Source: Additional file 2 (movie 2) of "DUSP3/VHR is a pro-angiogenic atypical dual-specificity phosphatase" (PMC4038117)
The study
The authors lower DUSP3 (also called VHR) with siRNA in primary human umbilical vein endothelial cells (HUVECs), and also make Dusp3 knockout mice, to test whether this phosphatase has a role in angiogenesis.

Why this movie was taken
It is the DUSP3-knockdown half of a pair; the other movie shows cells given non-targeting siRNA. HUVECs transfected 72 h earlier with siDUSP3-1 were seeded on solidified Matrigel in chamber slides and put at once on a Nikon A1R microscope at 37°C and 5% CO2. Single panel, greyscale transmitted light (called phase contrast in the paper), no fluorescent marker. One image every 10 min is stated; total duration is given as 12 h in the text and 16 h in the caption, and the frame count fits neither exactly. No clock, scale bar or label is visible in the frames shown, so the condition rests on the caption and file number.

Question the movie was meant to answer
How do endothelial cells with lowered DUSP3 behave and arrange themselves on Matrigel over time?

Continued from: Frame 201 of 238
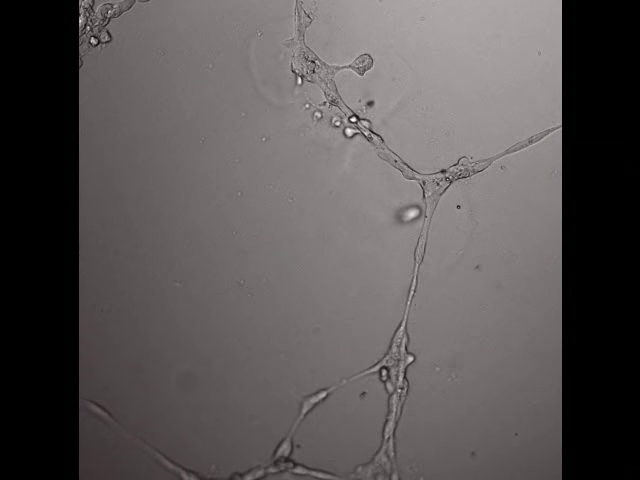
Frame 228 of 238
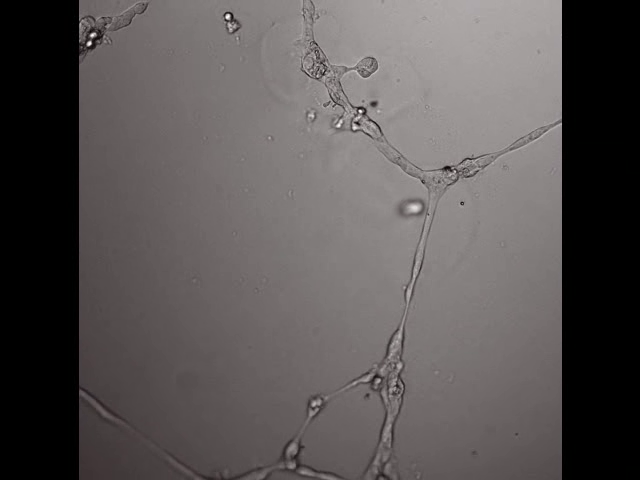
The network holds its layout while its cords bunch into beads joined by narrow necks, so maintenance now dominates over new linking. The side arm develops a constriction next to the upper Y junction, and the cord above it bulges where granular cells round up. The bridge spindle, by contrast, stays slender, and the ring's right cord draws in its spread base. Continued actomyosin pull on a fixed set of anchors could do this, with weakening matrix grip as an alternative.

The ring's corner cell broadens to a triangle, then contracts late into a compact granular body on two threads. Both links still hold; early rounding for mitosis or failing adhesion is possible.

The balled clump stays round on a thin stalk. Beside the upper cord, the bright lobes shrink and the small bodies persist, supporting cell death there. A clump of small round bodies arrives early in the open area and never spreads, so these are probably detached, dying cells. The large arc stays open.

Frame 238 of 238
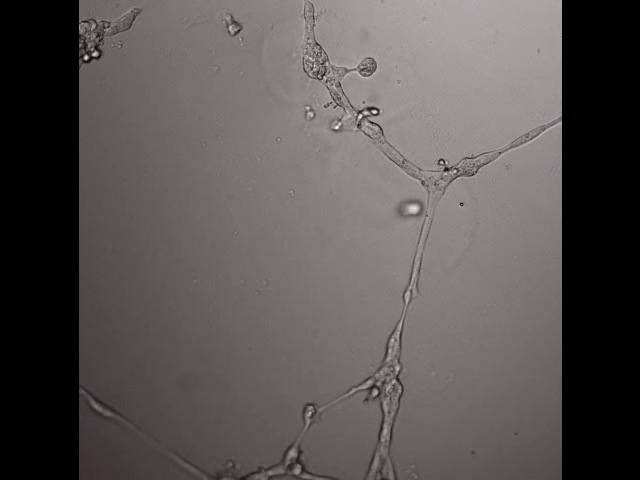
The network ends by shedding failing cells while its supporting cords hold. At the upper Y junction, a dark, granular body resolves abruptly into several small round bodies that stand off the inner edge and stay there. This favours apoptotic blebbing and extrusion, and the taut web beneath stays continuous, so neighbours probably keep carrying the tension. On the upper cord, the bright lobes draw out into a curved finger pointing away from the cord, perhaps a dying cell being pushed off.

Surviving cells keep compacting: granular cells above form a tighter clump, and the ring's right cord splits at its base into two thin strands. The ring's corner cell stays small and shifts outward without dividing, which weakens mitosis as the reason for its contraction; both links hold. The balled clump stays round.

Despite siDUSP3 treatment, these cells built and repaired one ring, but the large arc never closed. That alone does not point to DUSP3: the field given non-targeting siRNA also ends as a few beaded cords with rounded, blebby cells around a wide open area. Sparse seeding could limit both.

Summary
These endothelial cells build cords by probing, adhering and pulling. The 238 frames hold 96 real images, each shown two or three times; at the stated 10 minutes they span about 15.8 h, matching the caption's 16 h. At the start, scattered round and spreading cells have formed only a few groups. Thin processes usually reach neighbours before cell bodies move, and the links that hold draw their cells into spindles. A first narrow mesh closes at about 1.8 h (frames 26–28), then its strands converge into a single cord. By 3.5–4.3 h (frames 51–66) cells divide and a wider lower ring assembles; two daughters then extend toward both networks, and their bridge is clearly continuous only by about 7 h (frames 103–106).

From about 5 h onward, remodelling dominates. Cords narrow, probably through actomyosin contraction, and unanchored branches retract. The ring loses a link at about 8.2 h (frames 123–126) and regains it within about half an hour (by frame 133). Some rounded or blebby cells re-spread; others fragment and probably die. At the end a few smooth, beaded cords remain, sparse but connected, and the large upper arc is still open.

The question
The movie answers this partly. Taking the caption's word that DUSP3 is lowered, these cells can spread, extend processes, find partners, divide and form cords (frames 12–66), and they repair links (frames 123–141). That argues against a complete block of assembly; a partial or delayed defect remains possible.

The paired control, given non-targeting siRNA, has the same number of real images. It already holds a small closed mesh in its first frame, and at about 7 h it shows roughly three closed meshes where this field has one ring. It also starts denser: cells cover about 1.2 times as much area. In other work, cells seeded on Matrigel below a threshold density form isolated clusters (PMC6834294), so density alone could produce the difference. The control also loses and remakes links, narrows its meshes, accumulates blebby rounded cells and ends with few cords around a wide open area. Retraction and the unclosed arc are therefore not specific signs of DUSP3 loss. One field per condition cannot assign the sparser meshes to DUSP3; that needs replicate fields matched for density, with knockdown measured.

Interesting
1. *Division supplies bridges.* A spindle rounds, divides and re-spreads as two cells in line, which later link the upper network to the ring (frames 57–106). The side chain's bridge probably gains a daughter in the same way (frames 46–58). I am confident of the first division, less so of the rest. Retraction fibres may preserve its axis. Elsewhere, DUSP3 loss arrested cells in G1 and G2, and the authors suggest untransformed cells depend on it less (PMC2413255), so knockdown in the dividing cell matters. Test with H2B and membrane reporters, plus single-cell DUSP3 staining.

2. *Broken links return to old partners.* The side chain keeps a stub that later reconnects along the same line (frames 48–56), and the ring re-closes (frames 123–133). Endothelial cells permanently deform and gather Matrigel beneath their networks (PMC6327038), so remodelled gel could guide regrowth; the stub itself, secreted cues or chance could too. Confidence is moderate. Cut links by laser while imaging embedded beads.

3. *Rounding and blebbing have different outcomes.* The sphere at the ring's corner re-flattens (frames 158–166). A blebby cell on the opposite strand stays lobed for over three hours, becomes a smooth sphere, then merges into the cord (frames 53–166), by re-spreading or by engulfment. Cells on the upper cord instead break into bodies as the cord holds (frames 176–238). A lobed ball also persists for hours in the control. Blebbing is thus a poor marker of death here. Test with a caspase-3/7 reporter and VE-cadherin blockade, in both conditions.

